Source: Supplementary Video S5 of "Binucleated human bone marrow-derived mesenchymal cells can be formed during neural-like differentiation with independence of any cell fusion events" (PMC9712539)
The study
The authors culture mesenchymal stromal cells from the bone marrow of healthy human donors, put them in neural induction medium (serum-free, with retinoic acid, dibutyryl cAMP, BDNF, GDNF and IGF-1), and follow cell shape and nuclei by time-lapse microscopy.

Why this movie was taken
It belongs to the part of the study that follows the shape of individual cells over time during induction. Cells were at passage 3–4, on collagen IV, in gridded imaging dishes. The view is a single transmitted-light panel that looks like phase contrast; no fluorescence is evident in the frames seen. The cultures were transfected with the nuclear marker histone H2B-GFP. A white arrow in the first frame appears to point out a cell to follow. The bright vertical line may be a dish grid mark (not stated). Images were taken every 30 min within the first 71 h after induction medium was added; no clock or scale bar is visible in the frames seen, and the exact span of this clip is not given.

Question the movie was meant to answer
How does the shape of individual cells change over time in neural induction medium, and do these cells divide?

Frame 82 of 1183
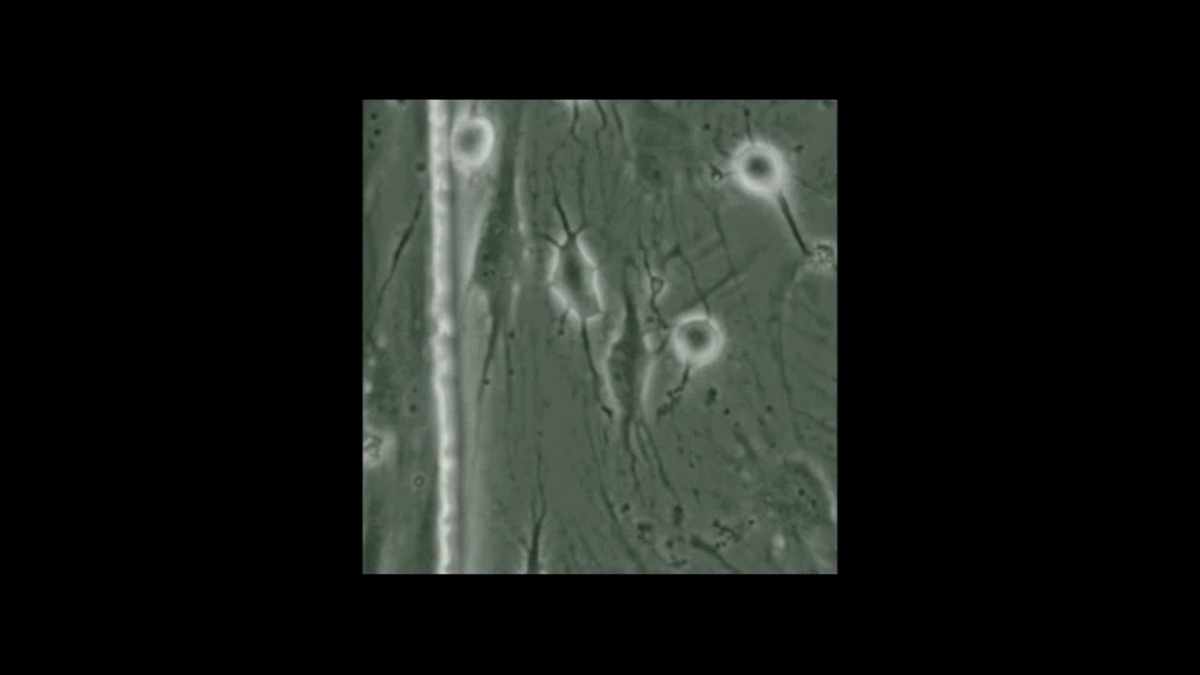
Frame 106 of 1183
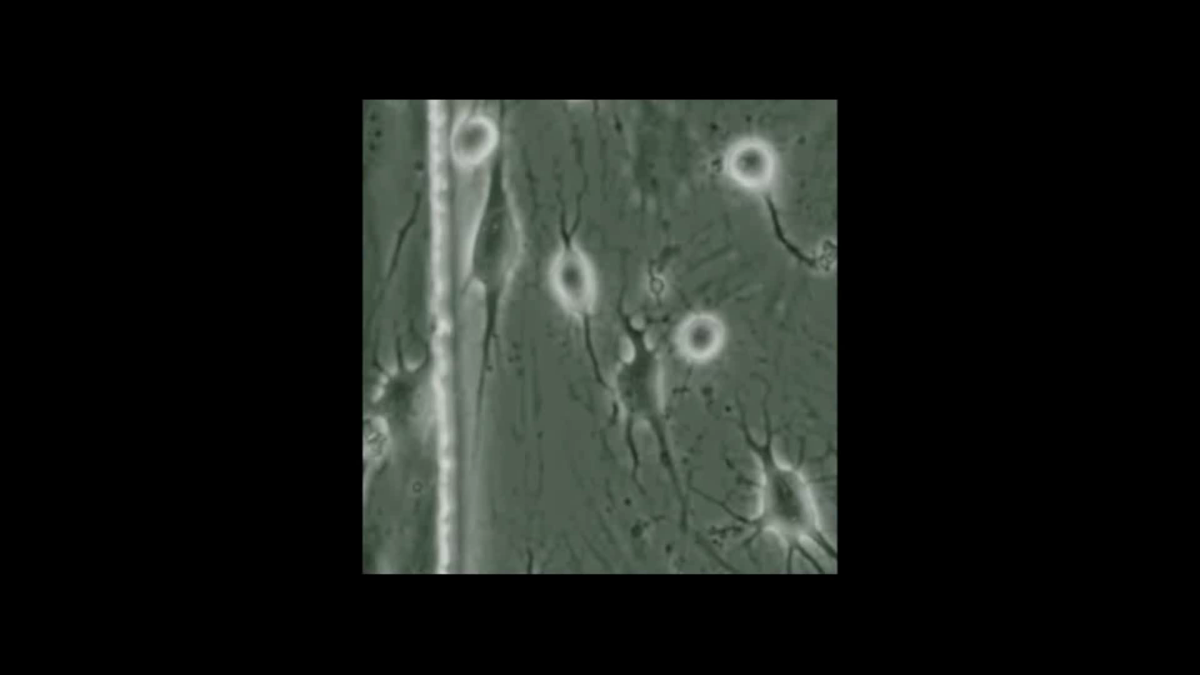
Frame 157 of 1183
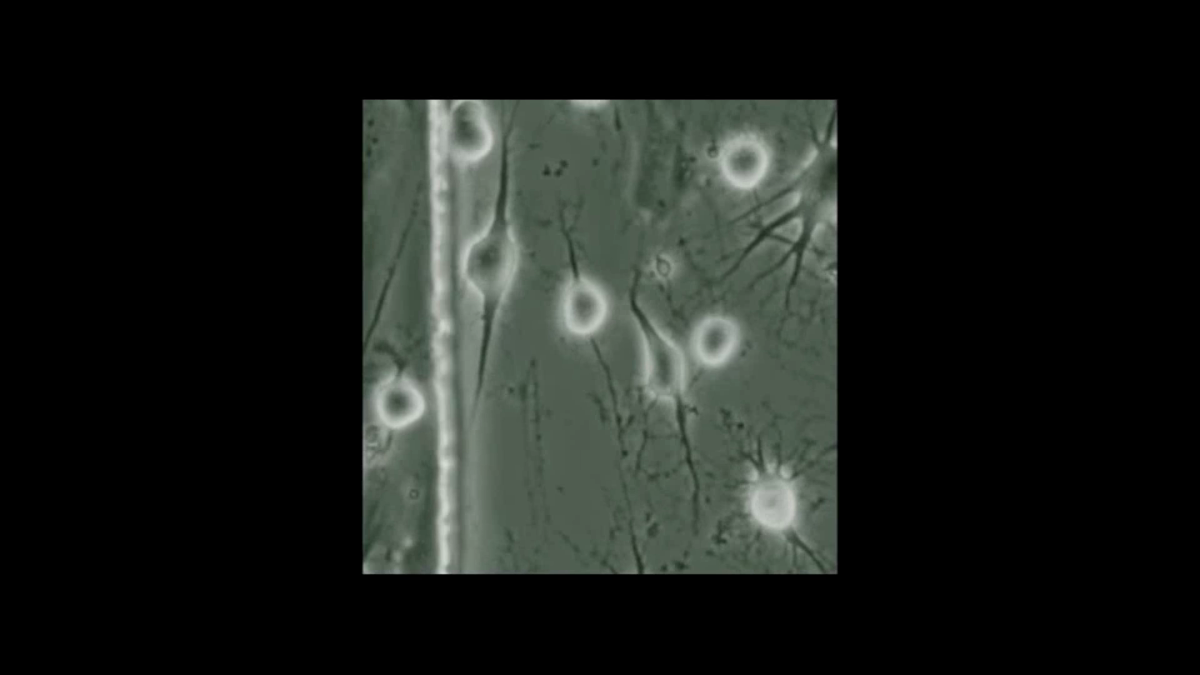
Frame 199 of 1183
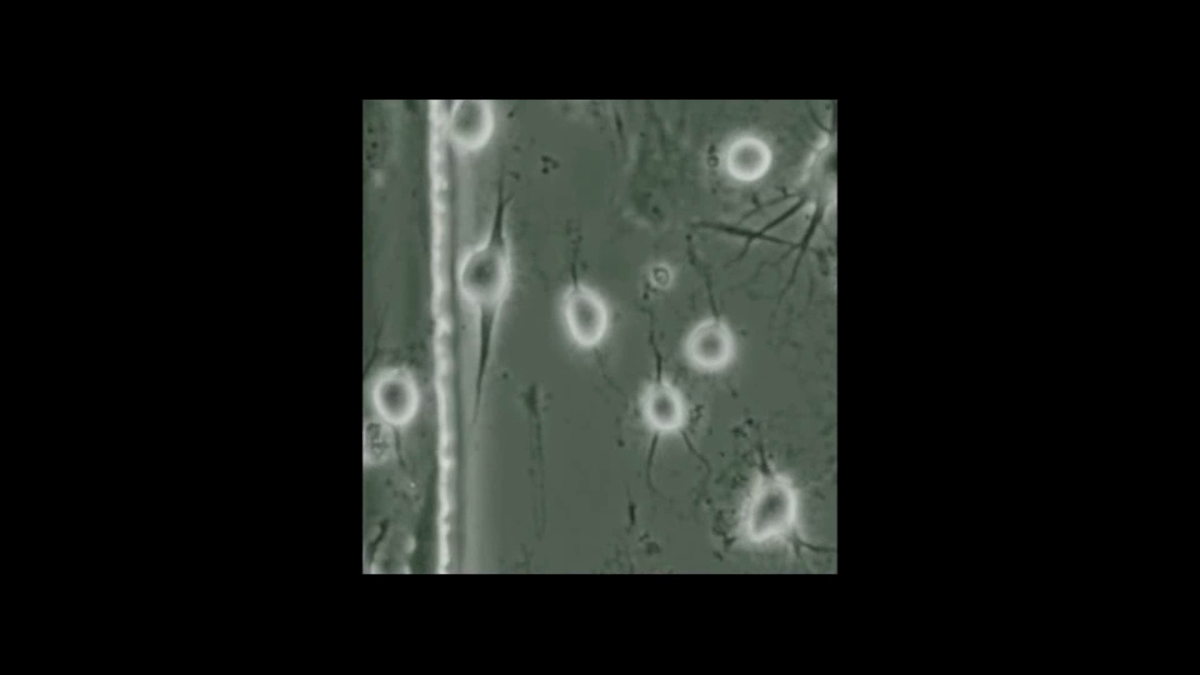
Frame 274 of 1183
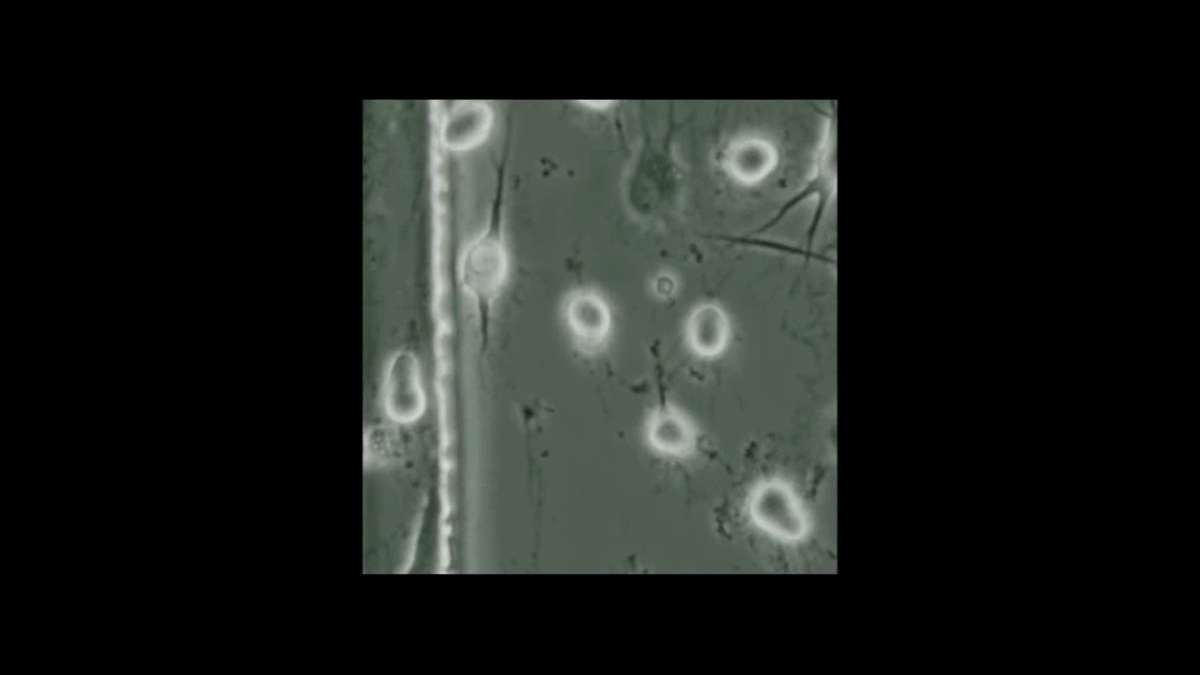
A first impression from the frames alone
Cells may leave the rounded state after a similar dwell of about one day, so cells that collapse later re-spread later. The notes call retraction and re-spreading unsynchronised, but pairing each cell's two events suggests an order. The central cell collapses by frame 82 and re-opens by 505. The cell below rounds by about 169-199 and flattens by about 639. The top-centre cell collapses by 303-307 and opens by 697. The slender cell becomes fully rounded near 370 and flattens between 740 and 772. At the summary's scale (142 images over about 70.5 h), all four dwells are roughly 22-28 h. The lower-right cell compacts by about 135-157 and is lost by 605, a similar dwell with a different outcome. The order and approximate durations are read from the frames. A cell-intrinsic timer, such as slow transcription, adhesion-protein resynthesis or adaptation to cAMP, is inference. Exceptions are serious: the upper-right cell is round from 34 to at least 908, the right neighbour dies after a much longer rounded period, and the slender cell's rounding onset is ambiguous.

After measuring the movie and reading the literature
No one-day timer for rounded stromal cells
Four hand-picked cells seem to stay round for about a day before flattening again, but once omitted neighbours and two other movies are measured the time spent round runs from about 15 to over 50 hours and does not reliably follow when each cell rounded up.

Human marrow stromal cells in neural induction medium pull in, become bright and round, and many later flatten again. The first reader proposed that each stays round for about a day, so late rounders re-spread late, hinting at an internal timer. The decisive tests, blind scoring and staggered induction, cannot be run on these files; the tests that can be run go against the timer.

The events are real. The clip holds 142 images at 30 min, and Fig 3 agrees. Three of the four cited cells stay contracted for 25.5, 28.5 and 23.5 h. The fourth fits only if its onset is moved; judged like the others it lasts 39.5 h. Two cells in the same view were omitted: one lasts 33.5 h, the other about 51 h, partly clipped. Of all six, three lie near one day, dwell spread (SD 10.3 h) exceeds exit spread (8.0 h), and onset does not predict exit (rho -0.20, shuffle P 0.63).

S1 shows a whole grid square for 48 h. Only 1 of 14 cells seen to flatten had a dwell of 22-28.5 h, and 34 of 37 scored tracks exceeded 28 h. Onset versus exit has slope -0.09 +/- 0.35, where a timer predicts +1; a planted timer is detected in 91-100% of runs. Without any tracking, the count of bright bodies is still 80 at 40 h against a peak of 87, where a planted one-day timer leaves about 4 to 8 (SD 5 h). In S3, six cells give 16.5-54.5 h, and the latest to round flattens before two of the earliest.

Two results limit what replaces the timer. Twelve of 14 S1 exits fall at 41-47 h, suggesting release by culture time, but the movie ends at 48 h and S3 and S5 exits are scattered. Conversely, among the eight S1 cells with clearly late rounding, seven dwell 28-39 h and rho is +0.35 (P 0.40), so a loose, longer minimum dwell is not excluded. Scoring was unblinded, and 52 of 89 tracks were dropped.

Thus dwell is variable in the three movies counted; its cause is untested. The source paper already says that cells stay spherical for days or revert, at differing times and rates, without dwell times. Two later or earlier papers from the group add none in the passages read. Fig S2, the relevant population plot, could not be displayed. What is left as new is only a negative result.

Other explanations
1. One-day cell-intrinsic timer in all cells: supported by 3-4 S5 cells, contradicted by tests 1-5. About 2%.
2. A loose, longer minimum dwell (about 28 h or more) with a broad tail: supported by 7 of 8 late-onset S1 cells; against, S1 16 to 46 (15 h), S3 16.5 h, S5 23.5 h. This is compatible with 'variable dwell'; as a real minimum, about 10%.
3. Re-spreading locked to culture time: 12 of 14 S1 exits at 41-47 h, Cox +0.06 per image (95% 0.002-0.117). Against: truncation at 48 h, left-censored onsets, S3 and S5 exits spread over 30-56 h, no medium change described in Methods. About 10%.
4. Timer only in a subset: subset defined by outcome. About 5%.
5. Repeated or spliced frames, drift: only regular frame holds, S1 drift under 1 px. Under 1%.
(Rivals 2 and 3 overlap with the main reading, so these do not sum to one.)

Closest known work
Nearest: PMC9712539 (source, opened): same reversible rounding, round for days, unsynchronised; no dwell measured. New here is only the negative test of a one-day dwell.
PMC10848534 (passages opened): same group, 2024; cells keep the spherical form several days, become neural-like or revert; no dwell times in the passages read.
PMC8187441 (passages opened): same group, 2021; cells 'did not differentiate at the same time'; no dwell times in the passages read.
PMC6393535, PMC5125369 (openings only, not opened): neural-like induction of MSC by cAMP-raising agents.
Five searches found no report of a fixed rounded-state dwell.

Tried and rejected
First tracker split ring-shaped cells; replaced by a deduplicated cohort tracker checked on contact sheets, with 52 of 89 cohort tracks dropped as broken, crowded or unclear. Because of that loss, a track-free count was added. Spliced or repeated frames rejected. A clock-locked release was tried as the main explanation and demoted, since it weakens in clear late-onset cells and S1 is truncated at 48 h. Fig S2 plot could not be opened.

